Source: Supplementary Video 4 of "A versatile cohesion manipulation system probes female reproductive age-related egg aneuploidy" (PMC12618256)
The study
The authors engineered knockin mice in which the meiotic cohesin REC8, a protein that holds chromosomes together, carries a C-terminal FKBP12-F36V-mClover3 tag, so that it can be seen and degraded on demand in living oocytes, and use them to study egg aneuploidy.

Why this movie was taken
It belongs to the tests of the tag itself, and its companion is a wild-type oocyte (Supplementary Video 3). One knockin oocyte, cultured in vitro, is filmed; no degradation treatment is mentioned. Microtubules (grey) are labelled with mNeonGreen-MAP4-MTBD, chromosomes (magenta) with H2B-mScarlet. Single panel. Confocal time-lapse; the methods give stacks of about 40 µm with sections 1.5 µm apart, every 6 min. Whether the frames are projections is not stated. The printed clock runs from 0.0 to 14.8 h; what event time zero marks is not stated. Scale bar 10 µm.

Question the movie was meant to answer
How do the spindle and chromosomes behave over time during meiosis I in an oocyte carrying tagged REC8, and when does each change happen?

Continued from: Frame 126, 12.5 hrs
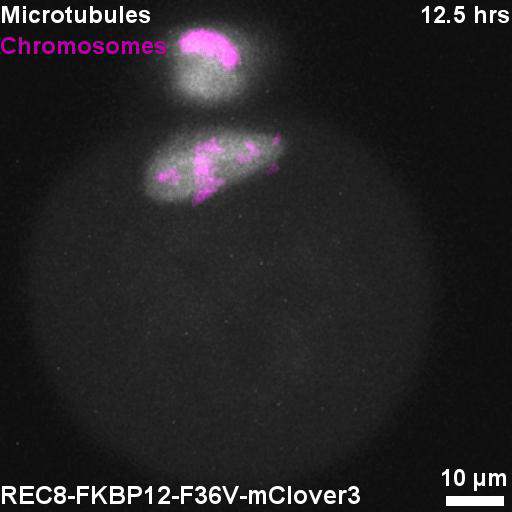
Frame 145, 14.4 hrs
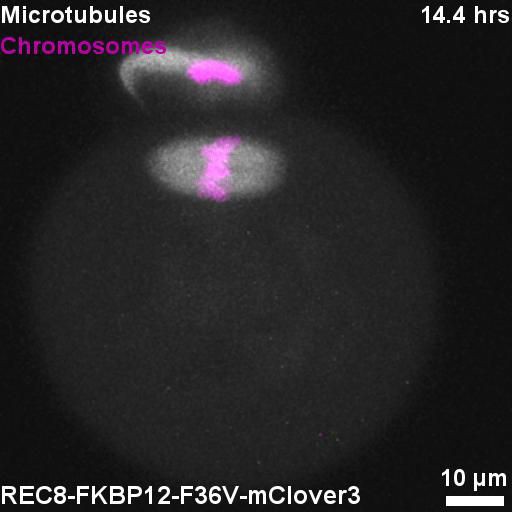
The oocyte has completed prometaphase II and settled into what is probably metaphase II arrest, in which eggs wait for sperm. The central band at 12.5 h was not lasting congression: by 12.8 h chromosomes are again scattered almost to both poles. Most then gather centrally by 13.1 h, one faint body remains about 7 µm poleward at 13.4 h, and all visible H2B lies in the plate by 13.8 h, after which only small protrusions of a few micrometres come and go. Aurora kinases probably corrected attachments until sister kinetochores bioriented; EMI2 normally then restrains APC/C.

A plate lasting over half an hour strengthens the case that shugoshin–PP2A protected centromeric tagged REC8, although overlap could hide single chromatids. The spindle shortens from about 26 µm while chromosomes are scattered to 23–24 µm once they align, and stays nearly parallel to the cortex, rocking by about 10° around 14.0–14.2 h.

In the polar body, microtubules rearrange from a rounded mass into a curved, tapering band by 13.1 h, which later lengthens. Its chromosomes stay clustered, without an evident bipolar spindle.

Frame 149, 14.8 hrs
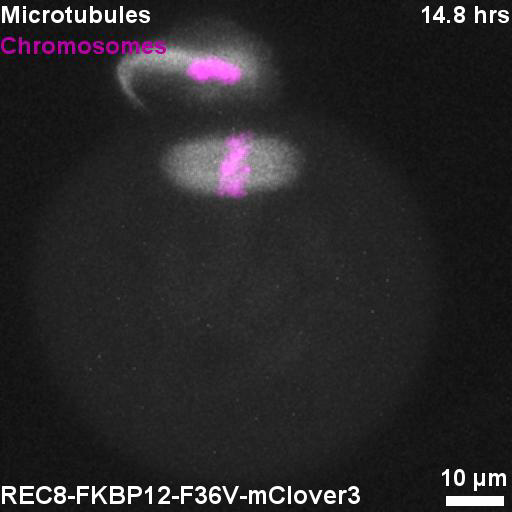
The oocyte is holding what is probably metaphase II arrest: the H2B plate stays undivided, now about an hour after full alignment, in a spindle still about 24 µm long. Small protrusions at the plate's ends come and go within 6–12 minutes, probably oscillating sister pairs or spindle roll, and no body leaves the plate. This persistence fits EMI2-restrained APC/C and surviving tagged centromeric REC8, though single chromatids could hide in the plate.

The spindle shifts about 3 µm along the cortex, mostly in the last six minutes, while the polar body's chromosomes barely move and the cytoplasm hardly turns. Whole-oocyte rotation is therefore unlikely to explain it; cortical actin or cytoplasmic streaming could. The polar body's microtubule band and chromosome cluster hardly change.

Overall, this oocyte breaks down its envelope near 1.1–1.3 h, enters anaphase I at 10.8 h and aligns for meiosis II by 13.8 h. The wild-type companion oocyte enters anaphase at 10.3 h, a similar interval after its own envelope breakdown near 1.0 h. Tagged REC8 thus appears functional and cleavable here, with timing close to that one control, but euploidy would need chromosome counts.

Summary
The oocyte separates homologues, then keeps sister chromatids paired, because REC8 cohesin is cut along chromosome arms at anaphase I but protected at centromeres. At 0.0 h no spindle exists, and a probe-excluding central area suggests an intact nucleus. That exclusion lasts to 1.1 h and is gone by 1.3 h, so envelope breakdown falls in between. Microtubules envelop the chromosomes by 1.7 h, and a clear bipolar spindle stands by 4.9 h. Chromosomes form a compact plate at 6.8 h, but single bodies leave and rejoin it until about 9.8 h, probably while attachments are corrected. The spindle nears the cortex by about 7.8 h and, from 10.1 to 10.7 h, slides along it and tips nearly side-on, turning much more than the surrounding cytoplasm. The plate splits by 10.8 h, presumably through separase; the spindle swings toward a pole-first position by 10.9 h, and a polar body forms from 11.0 h. By 12.5 h the midzone has gone and a second spindle surrounds the retained chromosomes. These align by 13.8 h and stay aligned to 14.8 h, probably in metaphase II arrest.

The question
The movie answers this clearly for the visible sequence in one oocyte, but only partly for REC8 function. The single plate at 6.8 and 10.5 h, the two separated sets at 11.0 h, and the retained plate with a polar body at 14.8 h show meiosis I completed. Anaphase begins between 10.7 and 10.8 h, roughly 9.5 h after envelope breakdown. The wild-type companion (Supplementary Video 3) splits between 10.2 and 10.3 h, a little over 9 h after its own breakdown near 1.0 h, so the tagged oocyte is not obviously delayed; one oocyte of each cannot show more. The undivided plate followed by an abrupt split without a lasting laggard suggests that tagged REC8 holds homologues and can be cleaved. The mClover3 signal is not shown here, but in the companion Supplementary Video 2 it lines the arms before anaphase I and afterwards remains only as small spots, as expected for arm cleavage and centromeric retention. Chromosomes cannot be counted.

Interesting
First, anaphase comes about four hours after the first compact plate, with repeated excursions between. Because the wild-type oocyte takes a similar time from envelope breakdown to anaphase, this long wait is probably ordinary for mouse meiosis I and not a cost of the tag. Whether the excursions are ordinary is open, since the wild-type spindle is mostly seen end-on. Kinetochore tracking in both genotypes and MAD2 imaging would test this. Confidence is high in the excursions, low in their cause.

Second, the spindle tips from about 25° to 73° off the cell's radius before anaphase, then returns to about 35° within twelve minutes of the last undivided plate. In other work most spindles enter anaphase perpendicular to the cortex, and spindle migration with protrusion after anaphase onset lets side-on ones still divide asymmetrically (PMC6168559). This oocyte may be such a rescue. Confidence is moderate, since out-of-plane rolling could contribute. Faster three-dimensional imaging with cortical landmarks, plus formin or myosin inhibition, could separate these.

Third, polar-body microtubules form a curved band without an evident bipolar spindle, while the egg's spindle aligns its chromosomes. The wild-type polar body does build a spindle-shaped array by 11.9 h, before it breaks down by about 14 h, so small volume alone does not prevent assembly; damage, geometry or chance variation between polar bodies may. Confidence is high in the asymmetry, low in the cause. More polar bodies of both genotypes, with CDK1 and Ran-GTP sensors, could test it.

